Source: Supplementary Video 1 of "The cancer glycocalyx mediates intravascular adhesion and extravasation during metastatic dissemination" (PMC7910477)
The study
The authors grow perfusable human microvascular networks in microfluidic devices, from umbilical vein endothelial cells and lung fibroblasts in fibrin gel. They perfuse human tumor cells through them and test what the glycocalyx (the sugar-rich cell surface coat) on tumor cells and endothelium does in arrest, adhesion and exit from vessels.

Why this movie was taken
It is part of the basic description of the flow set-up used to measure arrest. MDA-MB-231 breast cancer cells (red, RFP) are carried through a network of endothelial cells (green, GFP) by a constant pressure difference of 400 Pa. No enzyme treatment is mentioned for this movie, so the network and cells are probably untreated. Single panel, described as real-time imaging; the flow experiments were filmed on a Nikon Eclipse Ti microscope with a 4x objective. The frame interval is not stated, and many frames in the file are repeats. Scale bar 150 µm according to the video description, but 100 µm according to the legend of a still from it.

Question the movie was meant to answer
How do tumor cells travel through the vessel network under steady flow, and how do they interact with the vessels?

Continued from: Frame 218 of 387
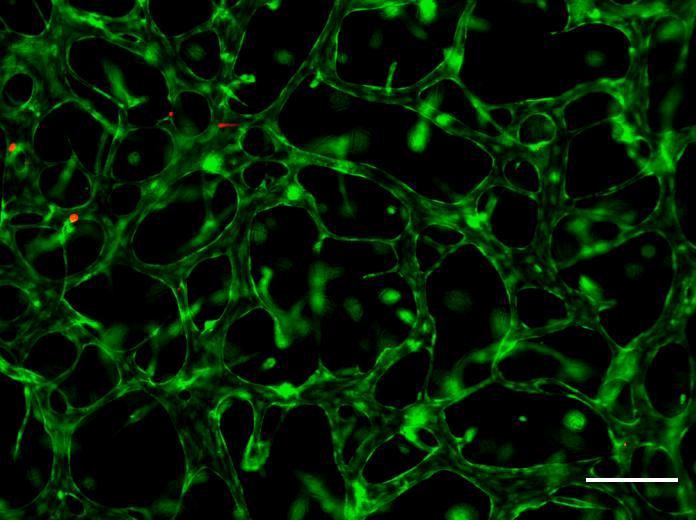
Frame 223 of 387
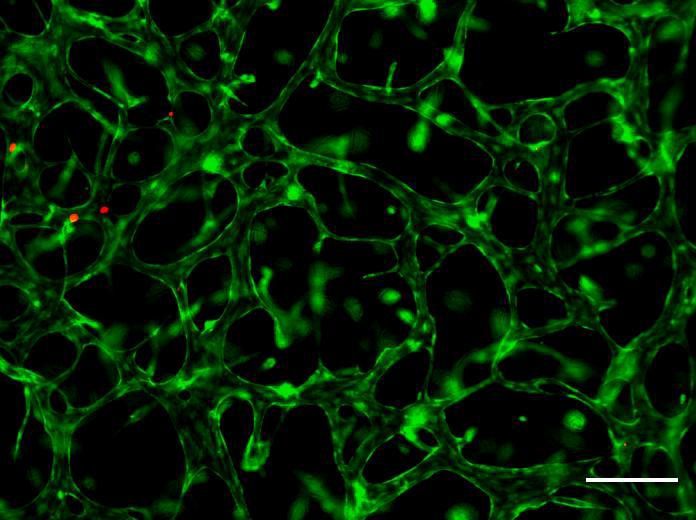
The flow carries the RFP object down and to the left through the broad vessel, confirming the leftward direction I had thought likely. It slows as it goes: four successive marks lie nearly end to end, each only one to three cell widths beyond the last, and they thicken into a short wedge beside a gel island. The object then vanishes for one frame and reappears about ten cell widths farther on as a compact mark in the dim vessel junction close to the lower arrested cell. Its size now matches that cell, so a whole tumor cell fits better than a fragment.

The slow stretch in the broad vessel fits fluid spreading into a larger cross-section. The single large step fits a quick run through the narrower vessel leading to the junction, too fast or too far out of focus to record, though a second cell arriving there cannot be excluded. Branching flow or brief wall contact could brake the cell at the junction, but one frame cannot show arrest, and its nearness to the held cell does not show contact.

The two rounded cells and the thin-branch spot remain in place.

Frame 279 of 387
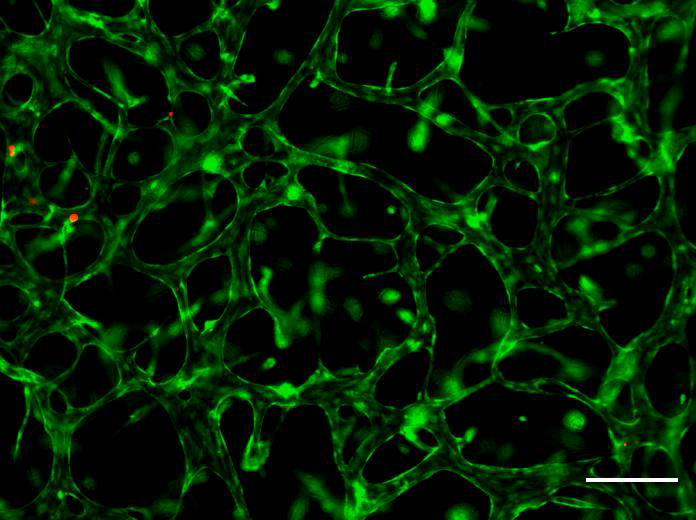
A tumor cell is caught at the junction beside the lower arrested cell for about fifty frames, then released. Through frame 272 it stays compact and shifts by less than half its width; it then creeps faster for six frames, about half a width in all, and is gone. A dim, diffuse RFP spot now lies about eight cell widths farther left, beyond the held cell. It is probably the same cell just arriving, dim because it was there for only part of the exposure or lies at another depth. One frame cannot show whether it is stopped. Creep followed by abrupt loss resembles the earlier release in the lower vessel, and fits either failing wall bonds or a cell slipping past a narrow spot.

The faint speck beside the arrested cell near the left edge drifted away down its own vessel and disappeared around frame 250, so it is not the source of the new spot.

That arrested cell has turned to lie along its vessel and lengthened from about 9 to 12 pixels' worth of outline, roughly a third, with its downstream end leading and a waist now forming two lobes. The change is gradual and no RFP object is seen to reach it, so drag deforming the cell, or turning an attached pair into view, fits better than a newcomer lodging against it. It has crept by about a third of its width and shows no clear exit from the vessel. The lower rounded cell and the thin-branch spot stay unchanged.

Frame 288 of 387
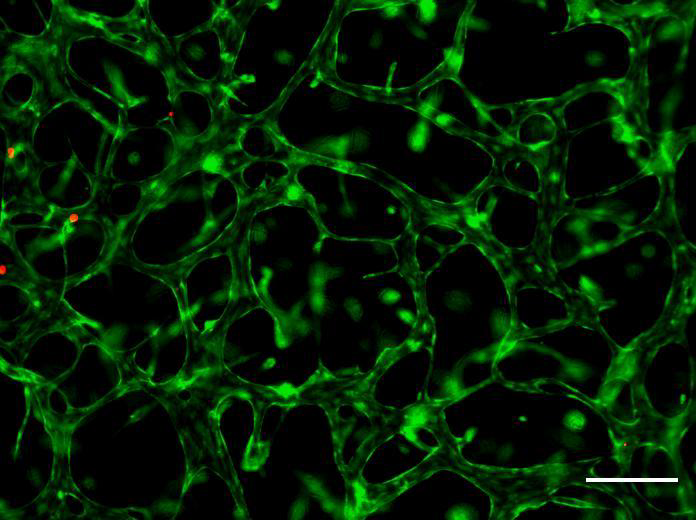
The flow keeps the released tumor cell moving through the vessels beyond the lower arrested cell, so the dim spot there was not a new arrest. Within one frame its RFP becomes a compact body as bright and as large as the cell that had been held at the junction, which supports one whole cell. The dim frame then reflects its late arrival within the exposure or a brief loss of focus. For seven frames it drifts left by about one cell width, a little more slowly with each frame, then disappears. Another short slowing followed by departure suggests a slow-flow pocket or brief wall contact, then faster carriage.

An RFP cell of the same brightness next appears at the left edge, several cell widths below. It is probably the same cell following a descending vessel at or just beyond the edge, though a second arrival cannot be excluded. Its compact shape suggests slow movement, but not proven capture.

The two-lobed cell near that edge shifts by perhaps a third of its width while keeping its waist. This is as far as it crept over the previous fifty frames, so it may be slipping faster under drag. The lower rounded cell and thin-branch spot stay fixed.

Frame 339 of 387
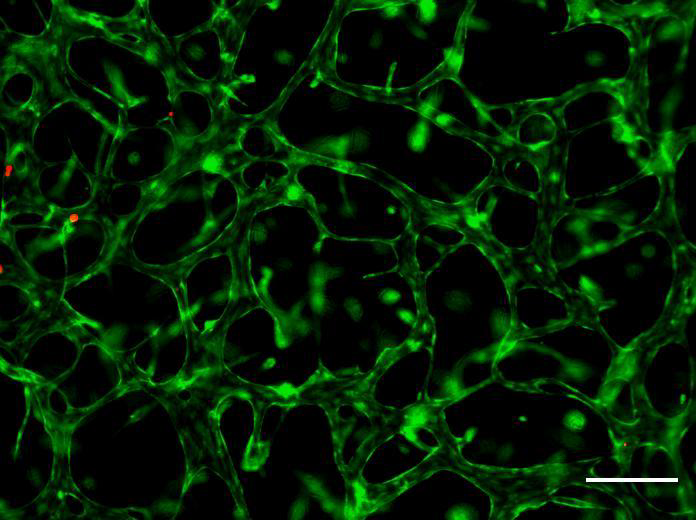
The flow drags the two-lobed tumor cell near the left edge off its holding site, so only one of the three cells first called arrested is still firmly held. My reading of its long hold as stable arrest was too strong. It creeps about two cell widths down its vessel, roughly one in each half of the interval and with no sudden jump, and moves off the GFP-bright endothelial patch. Both lobes travel together, the smaller one leading and slightly drawn out, which fits one cell deforming under drag or two cells stuck together, and weakens the idea of a second cell lodged against a fixed one.

Steady braking suggests wall bonds that break and re-form, though a deformable cell squeezing along a tight lumen would move similarly.

The cell at the left edge shifts only a fraction of its width outward, so it is now braked or arrested rather than freely carried. The lower rounded cell and thin-branch spot stay fixed.

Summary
Endothelial cells form a connected, perfusable network. A constant 400 Pa pressure difference drives flow through it, and vessel geometry and braking at particular sites shape each tumor cell's journey. The frame interval is unknown, so times are frame numbers.

From frames 1 to 8, a tumor cell was carried from the right edge through several junctions, slowing where the vessel widened and speeding up in narrower branches. What is probably the same cell paused below a hub at frame 9, then moved on by frame 11. A rounded cell in the lower vessel, initially still, began to creep around frame 16, escaped abruptly at frame 34 and was carried off through frame 36. An unusually bright cell, or clump, made a U-turn in from and back toward the upper edge at frames 52–55. At frames 171–186 a cell slowed at the right-hand hub and crawled past it before being swept away. From frame 218 a further cell crossed the upper-left vessels, was probably the one held at a junction from 223 to about 272, then was released and moved on in stops and starts to the left edge by 288. The cell near that edge pivoted from about frame 207, became two-lobed, crept about two cell widths by frame 339 and then stalled, its lobes drawing apart until the end. One rounded cell and the small spot at the thin branch held throughout.

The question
The movie answers the question partly. Transit is clear: tumor cells follow open vessels, choose branches at junctions and change speed locally, often without stopping (frames 1–9, 34–36 and 52–55). Interaction ranges from brief slowing (frames 9–11, 81–83) and crawling (172–186) through holds that end in sudden release (16–34, 223–279) or slow creep (207–339) to a hold lasting the whole movie (the rounded cell at the vessel margin beside a gel island). Arrest is thus often reversible under steady flow.

The movie does not show why cells stop. Adhesion, tight lumens and locally weak flow all remain possible. I saw no clear exit from a vessel. With few cells and no comparison condition, it gives neither an arrest rate nor evidence on the glycocalyx.

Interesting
1. Two held cells crept and then escaped abruptly (frames 16–34 and 223–279), whereas another crept without a visible jump (frames 288–339). Bond failure and continual bond turnover could explain the difference, as could passage through different lumens. One of the releases was from a junction; in a simulated network containing red blood cells, tumor cells bound most at bifurcations and let go inside branches [PMC7928530]. I am confident of the motions, not the mechanism. Fast confocal imaging of lumen and cell, with stepped pressure and integrin blocking or glycocalyx removal, could separate these.

2. The U-turn (frames 52–55) suggests that local pressure differences can drive flow against the overall direction. I am fairly sure of the path, and entry at the upper edge is visible. The traveller carried about five times the RFP signal of the first fast cell, so it may have been a clump. Tracer beads and a flow model built from the three-dimensional network would test the flow, and a nuclear label would count the cells.

3. The cell near the left edge turned along its vessel, lengthened gradually and gained a second lobe without any visible newcomer, then crept as a unit (frames 207–339). By the last frame the lobes look like two rounded bodies joined by a narrow neck. It may be one cell deformed by drag or a pair attached from the start. I am unsure which. Nuclear and membrane labels would distinguish them, and comparing single cells with clusters would test the effect on arrest.

